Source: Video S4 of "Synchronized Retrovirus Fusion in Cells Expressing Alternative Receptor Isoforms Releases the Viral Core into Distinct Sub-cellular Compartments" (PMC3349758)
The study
The authors let an avian retrovirus (ASLV) pseudovirus be taken up by CV-1 monkey kidney cells while NH4Cl keeps endosomes near neutral pH, which blocks acid-dependent fusion. They then wash out NH4Cl with plain buffer (HBSS), which acidifies the endosomes, and follow single virus particles live. They compare cells carrying two forms of the virus receptor: TVA950 (transmembrane) and TVA800 (GPI-anchored).

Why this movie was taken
It follows one particle in a TVA800 cell. Green is Gag-GFP, marking the virus interior; GFP dims in acid. Red is DiD, a dye in the viral membrane, not pH-sensitive. The on-screen label gives the solution: NH4Cl, then HBSS for about 2 min, then NH4Cl again. Thin lines are tracked paths; a white circle is an author's mark. The main view is a close-up; the top-right inset appears to show the wider field. The colour bar is not explained. Images about every 1.5 s, at 37°C, played at 5 frames/s. Scale bar 1 µm.

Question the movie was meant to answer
How do the green and red signals of a single virus behave, in brightness, position and movement, as the solution is changed?

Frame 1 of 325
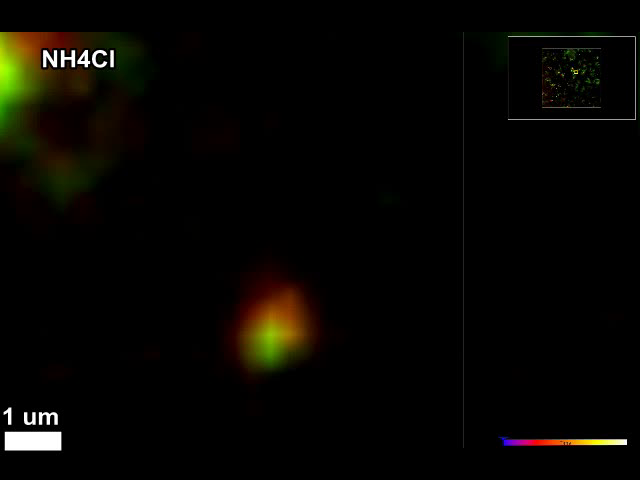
An ASLV pseudovirus carries two reporters here: Gag-GFP in its interior and DiD in its lipid envelope. The virus binds TVA800, a GPI-anchored receptor on the CV-1 cell, and is taken up into endosomes. From other work, receptor binding primes the ASLV envelope protein at neutral pH, and endosomal acid then drives it to merge the viral and endosomal membranes. NH4Cl, a weak base, holds the virus before that acid step. Washing it out acidifies all compartments quickly, at first because ammonia leaves and protons stay behind, almost without help from proton pumps [PMC3739801]. Gag-GFP would dim if the virus interior acidified, and could recover if a fusion pore connected that interior to the less acidic cytosol. DiD, insensitive to pH, follows the envelope and would fade if it diluted into a larger endosomal membrane.

In NH4Cl now, the particle is probably held unfused at near-neutral pH: Gag-GFP is clearly visible, and DiD overlaps it. The two signals are offset by about 0.3 µm, more than the width of a retrovirus (about 0.1 µm). Motion between channel exposures, channel misalignment or a second DiD-bearing membrane nearby could explain this, so one frame cannot show that core and envelope have separated. A brighter cluster nearby probably holds several other particles.

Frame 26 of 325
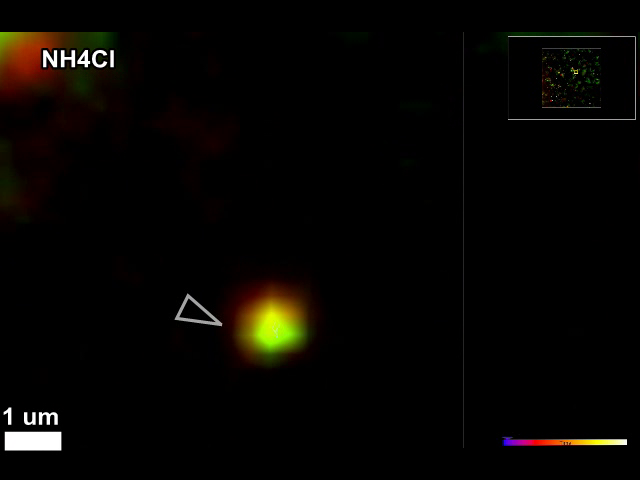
The virus stays in its pre-acid state for about 15 s in NH4Cl. Gag-GFP does not dim and DiD does not fade, as expected if the lumen and virus interior remain near neutral and the envelope still holds its dye. Both are brighter than in the first image, Gag-GFP by about half, but a focus change at the start could explain that.

The two signals overlap to within about 0.1 µm after the first seconds and stay together. That weakens the idea that core and envelope had separated. The slight remaining offset, with DiD usually on the same side, fits channel misalignment better, although a nearby DiD-bearing membrane is still possible.

The particle moves only about 0.2 µm, and its short track is just a small tangle. Its carrier is probably tethered or confined rather than being hauled along microtubules. The neighbouring cluster, by contrast, shifts and loses most of its Gag-GFP, so other compartments here remain mobile. This gives the baseline for the washout.

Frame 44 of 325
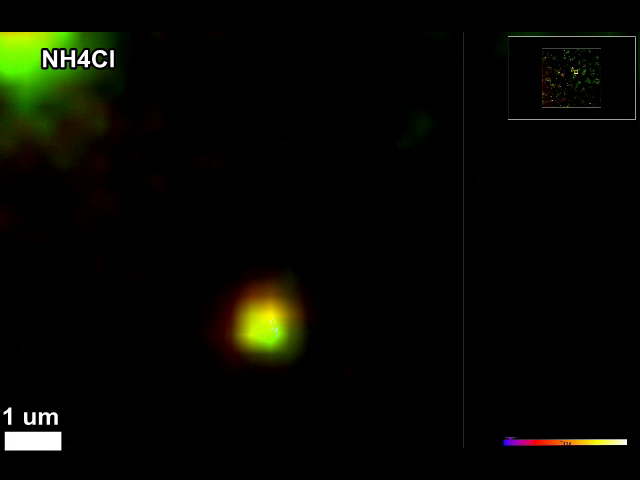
The virus stays in its pre-acid state for roughly another 10 s, to about 25 s in NH4Cl. Gag-GFP and DiD both remain strong and overlapping, with no sustained loss of either, so there is still no sign of acid reaching the core or of dye draining into the endosomal membrane. The particle jitters by only about a tenth or two of a micrometre and its track stays a tight knot, which again fits a tethered or confined carrier.

The DiD fringe shifts slightly around the core, so fixed channel misalignment alone does not explain it; small movements between exposures or nearby dye-bearing membrane may contribute.

The neighbouring cluster changes more: DiD dominates it at first, then Gag-GFP brightens strongly, mostly in the last five seconds. With NH4Cl still present, this is more likely virus-carrying compartments moving into view or focus than a pH change.

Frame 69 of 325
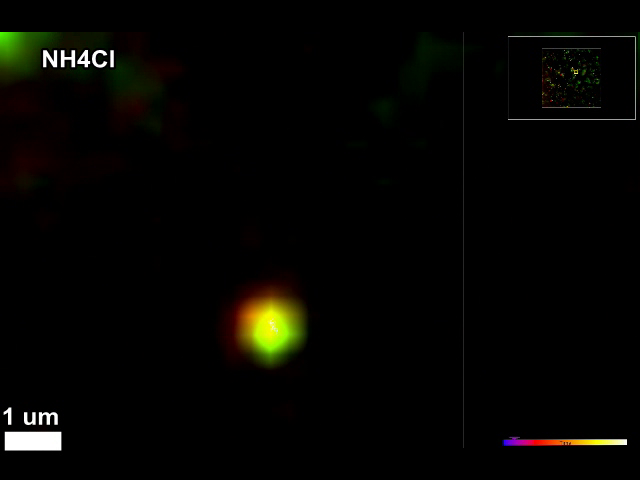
The virus remains arrested before the acid step for roughly another 15 s, to about 40 s into NH4Cl. Gag-GFP and DiD stay bright and overlapping. Their balance flickers between images without a trend, so neither acidification of the core nor loss of dye from the envelope is evident. The particle shifts by only about 0.1 µm and its track remains a tight knot, extending the evidence for a tethered or confined carrier. DiD still fringes the core, with no lasting separation.

The neighbouring cluster loses its strong Gag-GFP signal progressively, reversing its earlier brightening, while faint patches around it rearrange and its weaker DiD signal also fades. Because NH4Cl is still present, DiD fades too and the tracked virus does not dim alongside, the cluster's compartments are probably leaving the view or focal plane. This looks like traffic and not a shared pH change.

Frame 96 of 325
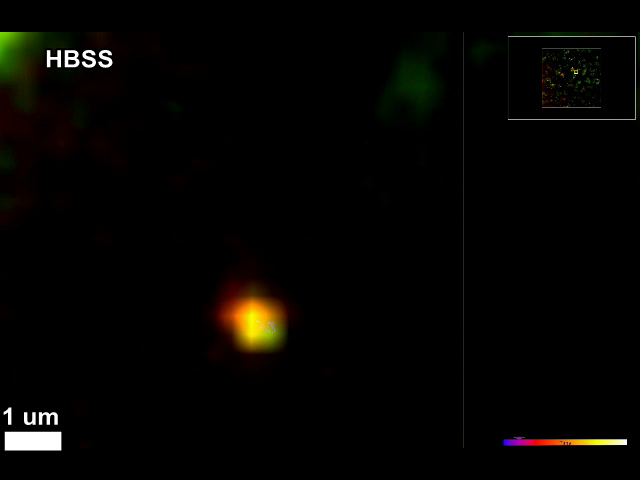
Endosomal acidification begins to reach the virus here. The solution label changes to HBSS about 50 s into the movie, and within the next 8 s Gag-GFP loses about a third of its total signal while DiD does not fall at all, so the particle's balance shifts toward the membrane dye. As ammonia leaves, protons stay behind and the lumen acidifies; protons reaching the virus interior would quench Gag-GFP. The steady DiD argues against simple defocus or loss of the whole particle, and the fall is too abrupt after a flat baseline for bleaching.

There is no sign of fusion yet: Gag-GFP has not recovered, DiD has not drained away, and core and envelope still overlap, with DiD fringing one side as before.

The particle drifts about 0.3 µm over the seconds around the solution change, its largest movement so far, then stays nearly in place. This could be a mechanical effect of the fluid exchange or a brief carrier movement, not sustained transport. The neighbouring cluster is now dim and too mobile to serve as a pH control.

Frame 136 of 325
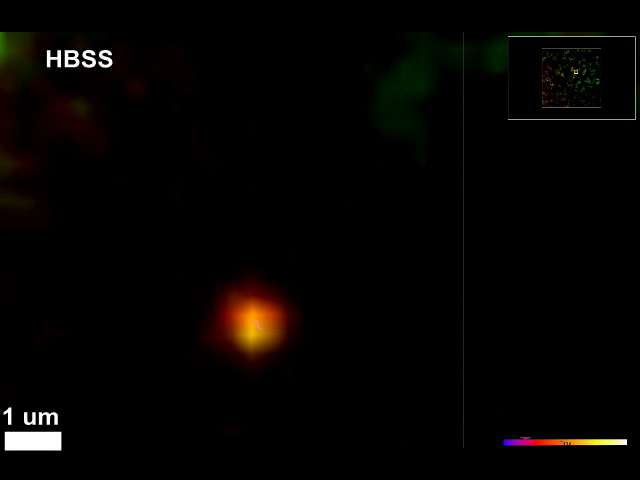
Endosomal acid keeps reaching the virus interior. Gag-GFP continues the decline that began at the washout, apart from a partial rebound lasting one image, and by about 30 s into HBSS it holds only some 40% of its NH4Cl signal. The fall is gradual and slowing, with a time constant of roughly 17 s, while DiD over the same particle is unchanged. Focus loss or bleaching would not readily cause such a GFP-only drop starting with the solution change. It fits a fall of pH in the lumen passing across the viral envelope and quenching GFP; in a companion TVA950 movie an unfused virus dims in HBSS in the same progressive way.

Fusion is still not evident: Gag-GFP shows no sustained recovery, as a pore to the cytosol should give, and DiD does not drain away. DiD's slightly wider halo at the end could be blur or nearby membrane. The particle moves only about 0.1 µm, so its carrier remains confined as it acidifies.

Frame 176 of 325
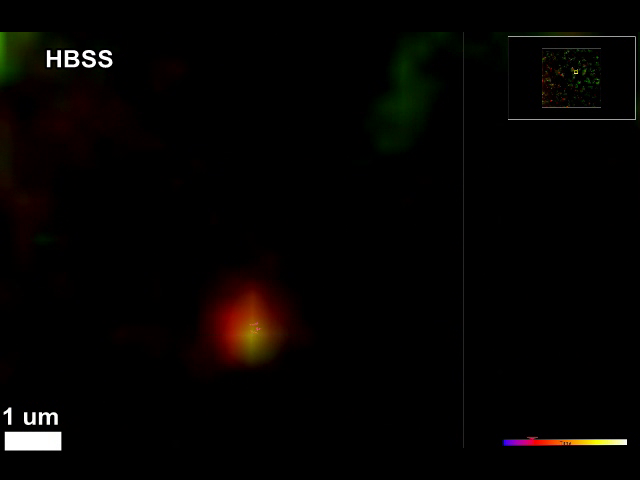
The virus interior reaches its most acidic state and stays there, about 55 s into HBSS by the end. Gag-GFP settles at a little under a third of its NH4Cl level and flickers without recovery, so there is no sign that a fusion pore has reconnected the virus interior to the less acidic cytosol. In other work, ASLV particles that fused in HBSS showed a step up in their pH reporter at this stage, while unfused ones kept falling [PMC3739801].

Over the second half of the interval DiD begins to change: its centre dims by about a third and its halo broadens, though its total falls only by some 15%. At the end Gag-GFP lies slightly to one side of DiD, by about 0.2 µm. This could be the first hint of dye spreading into endosomal membrane, but bleaching, a small focus change or movement between exposures is equally plausible.

The track's small tangle, about 0.2 µm across, shows the carrier is still confined.

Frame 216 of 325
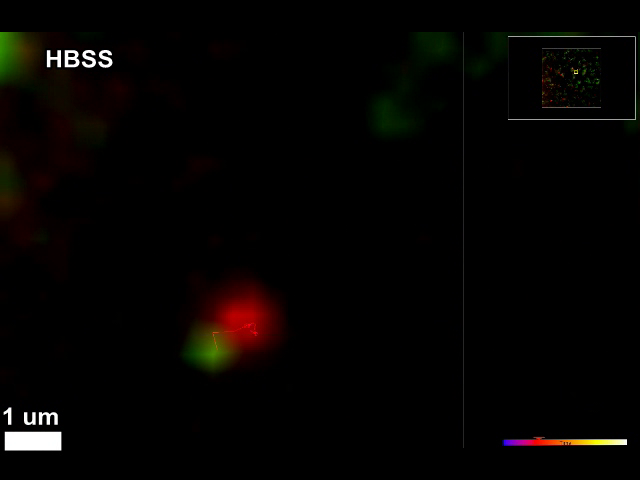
Gag-GFP parts from DiD, probably as the viral core leaves its envelope, about 75–80 s into HBSS. For most of the interval the two largely overlap in a confined carrier, with an offset of 0.1–0.3 µm. Then in three successive images, over 4–5 s, Gag-GFP moves about 0.7 µm away and its track leaves the tight knot. DiD stays behind as a single spot, about 15% weaker than in NH4Cl, with almost no Gag-GFP left over it.

Such a clean split exceeds the earlier offsets and suggests fusion followed by core release. Yet Gag-GFP stays as dim as before, or slightly dimmer. A core reaching the cytosol should have brightened: in a companion TVA950 movie the core roughly doubles in brightness as it parts from DiD in HBSS. The core here therefore seems to remain in acid. Later work from these authors reports that after NH4Cl arrest ASLV fusion can deliver cores into vacuoles [PMC4065388], for example by fusion with a vesicle inside a larger endosome. Two particles that shared one carrier, one poorly labelled with DiD, could also part this way.

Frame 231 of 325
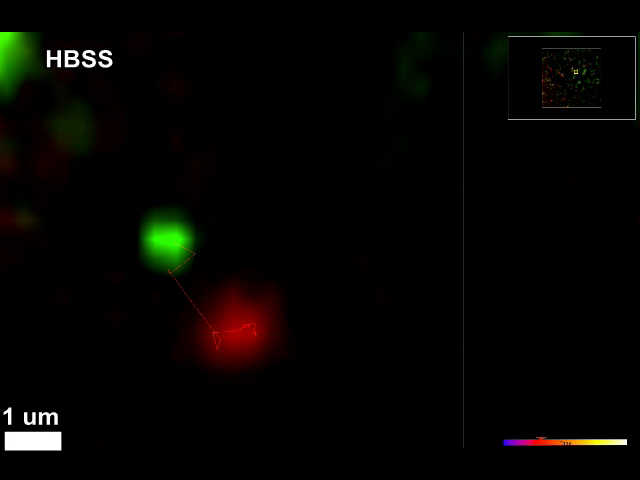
The separated Gag-GFP core moves well away from its envelope, and its behaviour changes from confined to mobile. After one last partial overlap it jumps about 1 µm between successive images, then moves on until it is roughly 2 µm from DiD, all within about 9 s. It carries almost no DiD, while the dye-bearing membrane stays where the particle had been confined.

Gag-GFP remains as dim as in the acidified virus for about the first 6 s, which suggests that the parting did not expose it to neutral cytosol; it fits a core still inside an acidic compartment. Then its total signal trebles in the last two images, about 3 s. Its spot widens only slightly while total signal trebles, so focus alone is a poor explanation. A real rise in pH around the core is more likely: late escape into cytosol could do this, and so could neutralising solution reaching the cell, since the label still reads HBSS but need not mark the exchange to the second. The neighbouring cluster brightens at the same moment, which fits a shared pH change, though its signal has fluctuated for other reasons. DiD hardly changes.

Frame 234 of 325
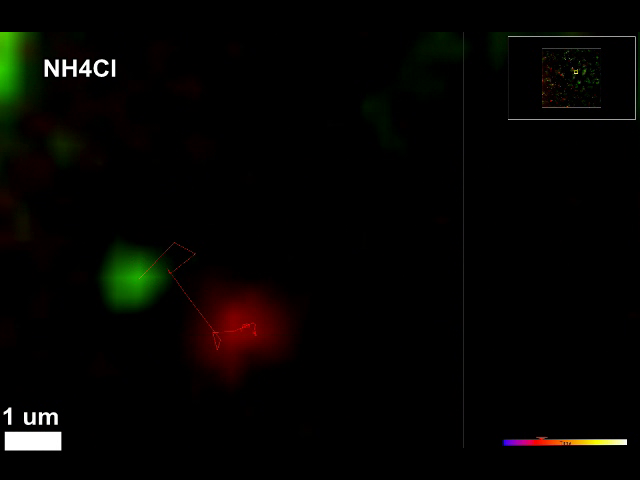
The Gag-GFP core moves again as the label returns to NH4Cl, still without its membrane dye. It takes a step of about 0.9 µm between two successive images. That step carries it sideways, so it stays roughly 2 µm from the DiD-bearing membrane, which has hardly moved; fluid exchange pushing the whole cell would have moved both.

Gag-GFP is somewhat dimmer and more diffuse than in the previous image, and DiD dips too, so a small focus change is likely. Even so, the core holds about twice the signal it had while drifting away in HBSS. The brightening began only some 3 s before the label switched, so NH4Cl de-quenching a core that was still in an acidic compartment is now a serious explanation. In a companion movie, an unfused virus in a TVA950 cell recovers within one image of the same label change. Late escape into cytosol just before the switch remains possible.

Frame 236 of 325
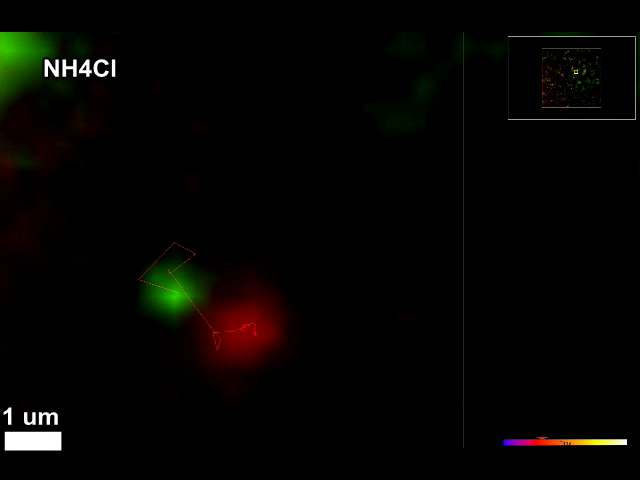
The Gag-GFP core keeps wandering without its membrane dye, now turning back toward the membrane it left. In the next image it has stepped about 0.75 µm, closing the gap from roughly 2 µm to about 1.4 µm. The DiD-bearing membrane barely moves, so fluid flow or stage drift shifting everything together would not explain the step. The reversal argues against steady motor-driven transport in one direction and fits a core jostled inside a roomy compartment or in crowded cytoplasm, although short back-and-forth motor runs would look similar. The two signals touch only at their blurred edges, so this is no sign of rejoining.

Gag-GFP looks more compact and its total is little changed, still about twice its level during the split. The core has thus stayed bright for several seconds after a long dim period, as expected once NH4Cl neutralises its surroundings. A core already in cytosol would also be bright, so this image alone does not decide between them.

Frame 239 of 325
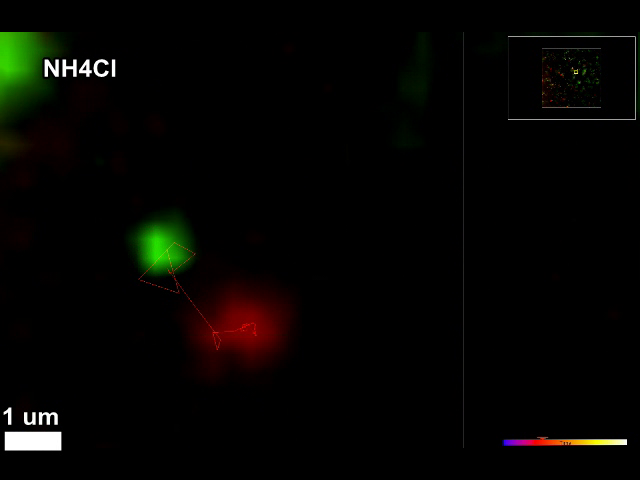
The Gag-GFP core wanders away from its old membrane again, still with almost no DiD. As the authors' arrowhead picks it out, it steps about 0.8 µm, reopening the gap from about 1.4 to 2 µm, while the DiD-bearing membrane stays put. This second reversal fits passive jostling better than sustained transport in one direction, and shows that its last approach was not recapture.

Gag-GFP brightens again, to well over twice its level while separating in HBSS. The likeliest reading is that NH4Cl is de-quenching a core that had stayed in an acidic compartment, so release from the envelope was not yet release into cytosol. Image-to-image changes of about a quarter show that focus adds flicker on top. The neighbouring cluster brightens as well, which fits either reading. A brightness that holds above the HBSS level would favour de-quenching over focus.

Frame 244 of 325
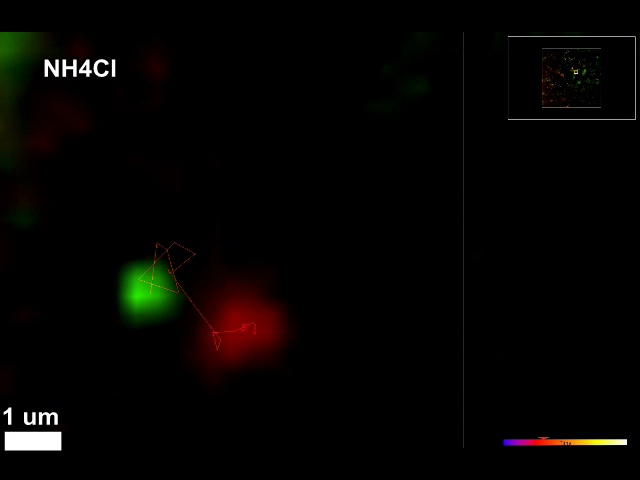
The Gag-GFP core keeps moving without its membrane dye, and its brightness now holds. It first shifts about 0.2 µm farther out, then steps about 0.9 µm alongside its old membrane. The gap closes from just over 2 µm to about 1.9 µm, while the DiD-bearing membrane barely moves and stays diffuse. Another change of direction within a small area fits a core jostled in a confined space, whether a swollen endosome or crowded cytoplasm, though short motor runs remain possible.

The neighbouring cluster loses most of its Gag-GFP while the core stays bright. NH4Cl would not be expected to dim it, so its fluctuations mostly reflect traffic or focus. The core's steady signal, at more than twice its level during the split and about 60% of its original NH4Cl brightness, supports de-quenching more than focus. Brightness in NH4Cl cannot itself tell a neutralised compartment from cytosol; the evidence for an acidic compartment is that the core was dim after it parted, before NH4Cl returned.

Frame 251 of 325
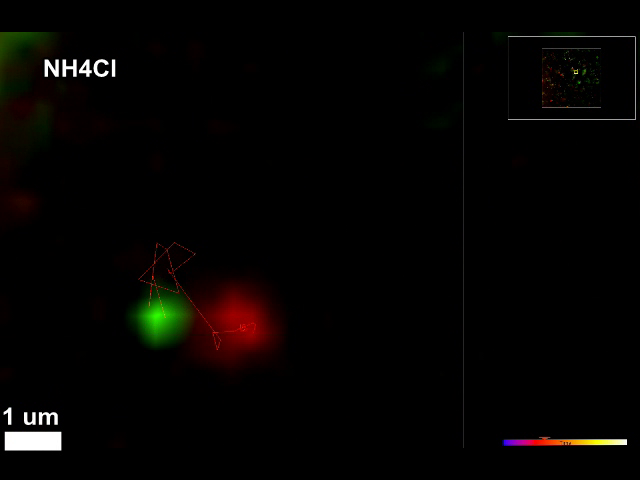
The Gag-GFP core keeps shuttling over the same small patch of cell, still without detectable DiD of its own. It first drifts about 0.3 µm, reverses by roughly 0.6 µm, then reverses again by about 0.9 µm toward its old membrane, narrowing the gap from about 1.9 to 1.4 µm. The DiD-bearing membrane moves less than 0.1 µm between images, so the whole cell is not moving. Since the split the core has repeatedly recrossed an area little more than 1 µm wide. This suggests a core caged by the wall of a swollen endosome or by crowded cytoplasm, although a carrier on a loose tether or making short motor runs would look similar.

Gag-GFP stays bright through these moves, peaking and then dipping by about a quarter in the last image. It remains at about twice its level during the split, as a compartment held neutral by NH4Cl would give. DiD looks slightly more compact at the end, so its diffuseness was probably at least partly focus and not steady spreading.

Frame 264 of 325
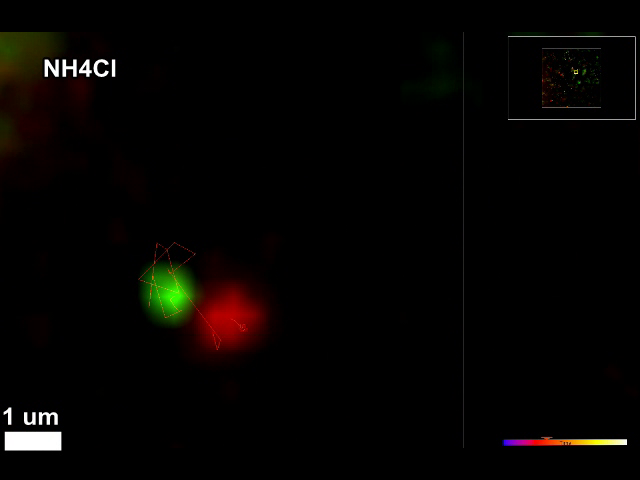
The Gag-GFP core becomes less mobile but remains apart from its old membrane. It steps about 0.3 µm toward the DiD-bearing membrane, then for about 6 s makes only small moves of about 0.1 µm, unlike its recent steps of 0.6–0.9 µm between images. The gap ends near 1.1 µm, with only the blurred edges touching. Contact with the wall of its compartment, or transient binding to a membrane or cytoskeleton, could restrain it. Images come at the same pace throughout, so this slowing is a real change in the core's mobility.

Gag-GFP stays bright without a further rise. That plateau is what a compartment neutralised by NH4Cl would show once equilibrated, and cytosol would look the same. DiD changes shape between images and ends more compact, so its earlier broad halo does not show progressive dilution. The dye-bearing membrane probably remains small, or this envelope has not drained its dye.

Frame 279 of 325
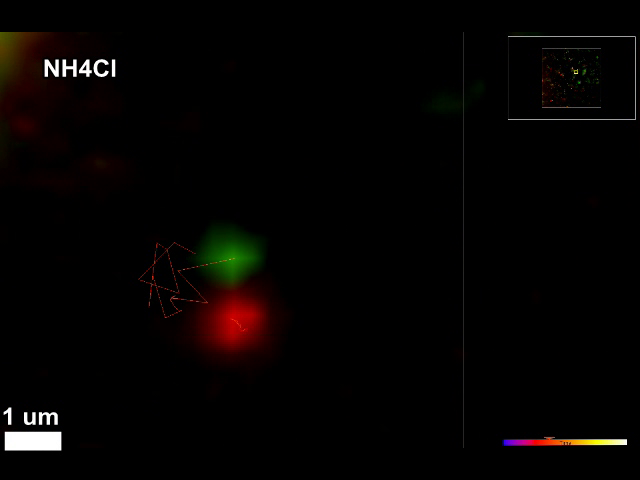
The Gag-GFP core breaks out of its brief restraint and travels around the edge of its old membrane, still as a separate body. It stays nearly still for about 5 s, then takes three large steps in successive images, within about 4–5 s. It moves about 0.6 µm toward the DiD-bearing membrane until their blurred signals partly overlap, about 0.8 µm away outward, and finally about 1 µm sideways into cell space it had not visited since the split. The close pass does not end in recapture, and the dye-bearing membrane barely moves. A stop followed by sharp turns suggests transient binding or caging, then escape. Short motor runs or a loose tether remain possible, since the core ends only about 1.1 µm away.

Gag-GFP dims by nearly half during these moves. NH4Cl should oppose acid quenching, so the core has probably moved in depth, which shows how much focus can add to its brightness. It is still brighter than it was while separating in HBSS. DiD stays bright and compact, again without clear dilution.

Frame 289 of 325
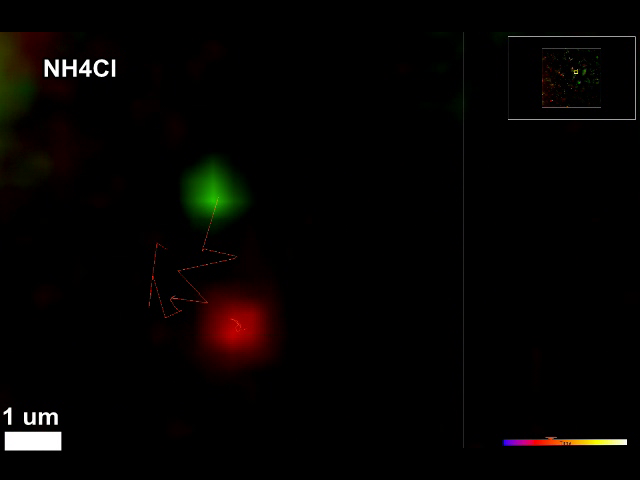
The Gag-GFP core escapes further from its old membrane and enters new cell space, so the small patch it kept recrossing was a temporary cage and not its limit. It first holds still, then steps back about 0.6 µm, pauses, and makes a jump of about 1 µm outward, all within about 6 s. The gap roughly doubles, from about 1.1 to 2.4 µm, while the DiD-bearing membrane moves less than 0.1 µm between images. This widening range makes a short tether to that membrane less likely; a closed compartment holding both would have to be several micrometres wide, so the core may instead travel in its own vesicle or in cytoplasm. Pauses, a reversal and a long step suit intermittent trapping, though a short motor run could produce the last jump.

Gag-GFP flickers between images without a trend, supporting focus changes on top of a steady neutral pH. The core still shows no detectable DiD. The membrane's DiD varies but is not steadily spreading, so fusion with little dye dilution remains possible, as does an unfused, separate DiD-labelled particle.

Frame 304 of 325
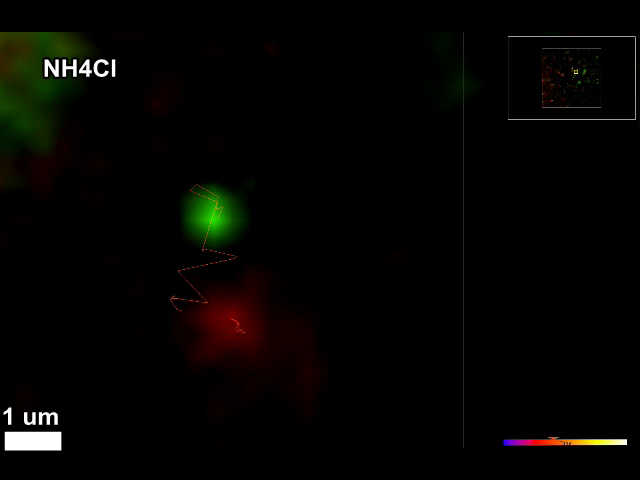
The membrane the core left behind now starts to lose dye, while the Gag-GFP core settles down again. For about 6 s DiD remains fairly compact. Over the last 3 s its spot loses about a third of its signal and becomes irregular, and a faint extension about 1 µm long appears on the side away from the core. The signal gained there roughly accounts for much of what the spot lost, so dye is probably passing into a larger or tubulating membrane, or a second dye-bearing piece is peeling off. A shift in depth of this membrane alone, or a labelled compartment passing by, is less able to explain a matching loss and gain.

The core moves outward to about 2.7 µm, returns by about 0.5 µm, then creeps toward the membrane, leaving a gap near 1.9 µm. This suggests renewed caging or transient binding after its long jump. Gag-GFP flickers without trend, as expected at steady neutral pH, although NH4Cl would keep a closed compartment neutral too.

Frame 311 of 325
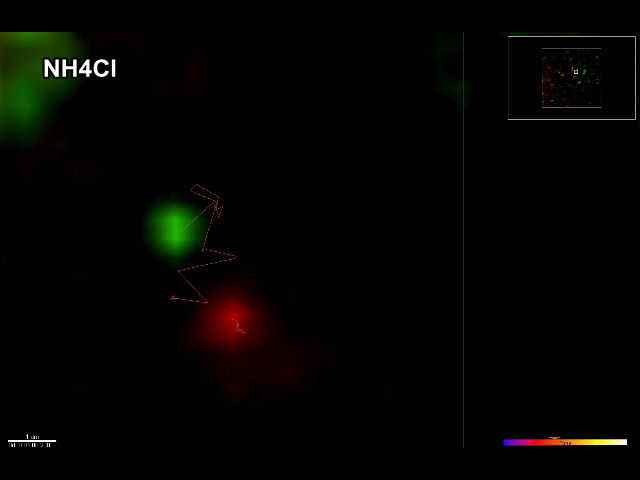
The membrane left behind draws back into a compact spot, but without regaining the dye it lost. Over about 4 s the spot's peak recovers to its earlier height, while its total stays about a quarter below the level before the change. The faint material on the side away from the core persists as weak, shifting patches. Some of the dye therefore seems to have moved into a separate, dispersed membrane, while the rest stays concentrated. A tubule or fragment leaving this membrane would do this, and so would two overlapping labelled structures drifting apart; movement in depth alone fits less well.

The Gag-GFP core makes only small shifts at first, then slips sideways by about 0.7 µm in one step. The gap stays near 2 µm because it moves around its old membrane more than toward it. Another pause followed by a jump fits a core intermittently caught, with a short motor run still possible. It carries no detectable DiD, and Gag-GFP varies without trend, so its pH environment gives no new clue.

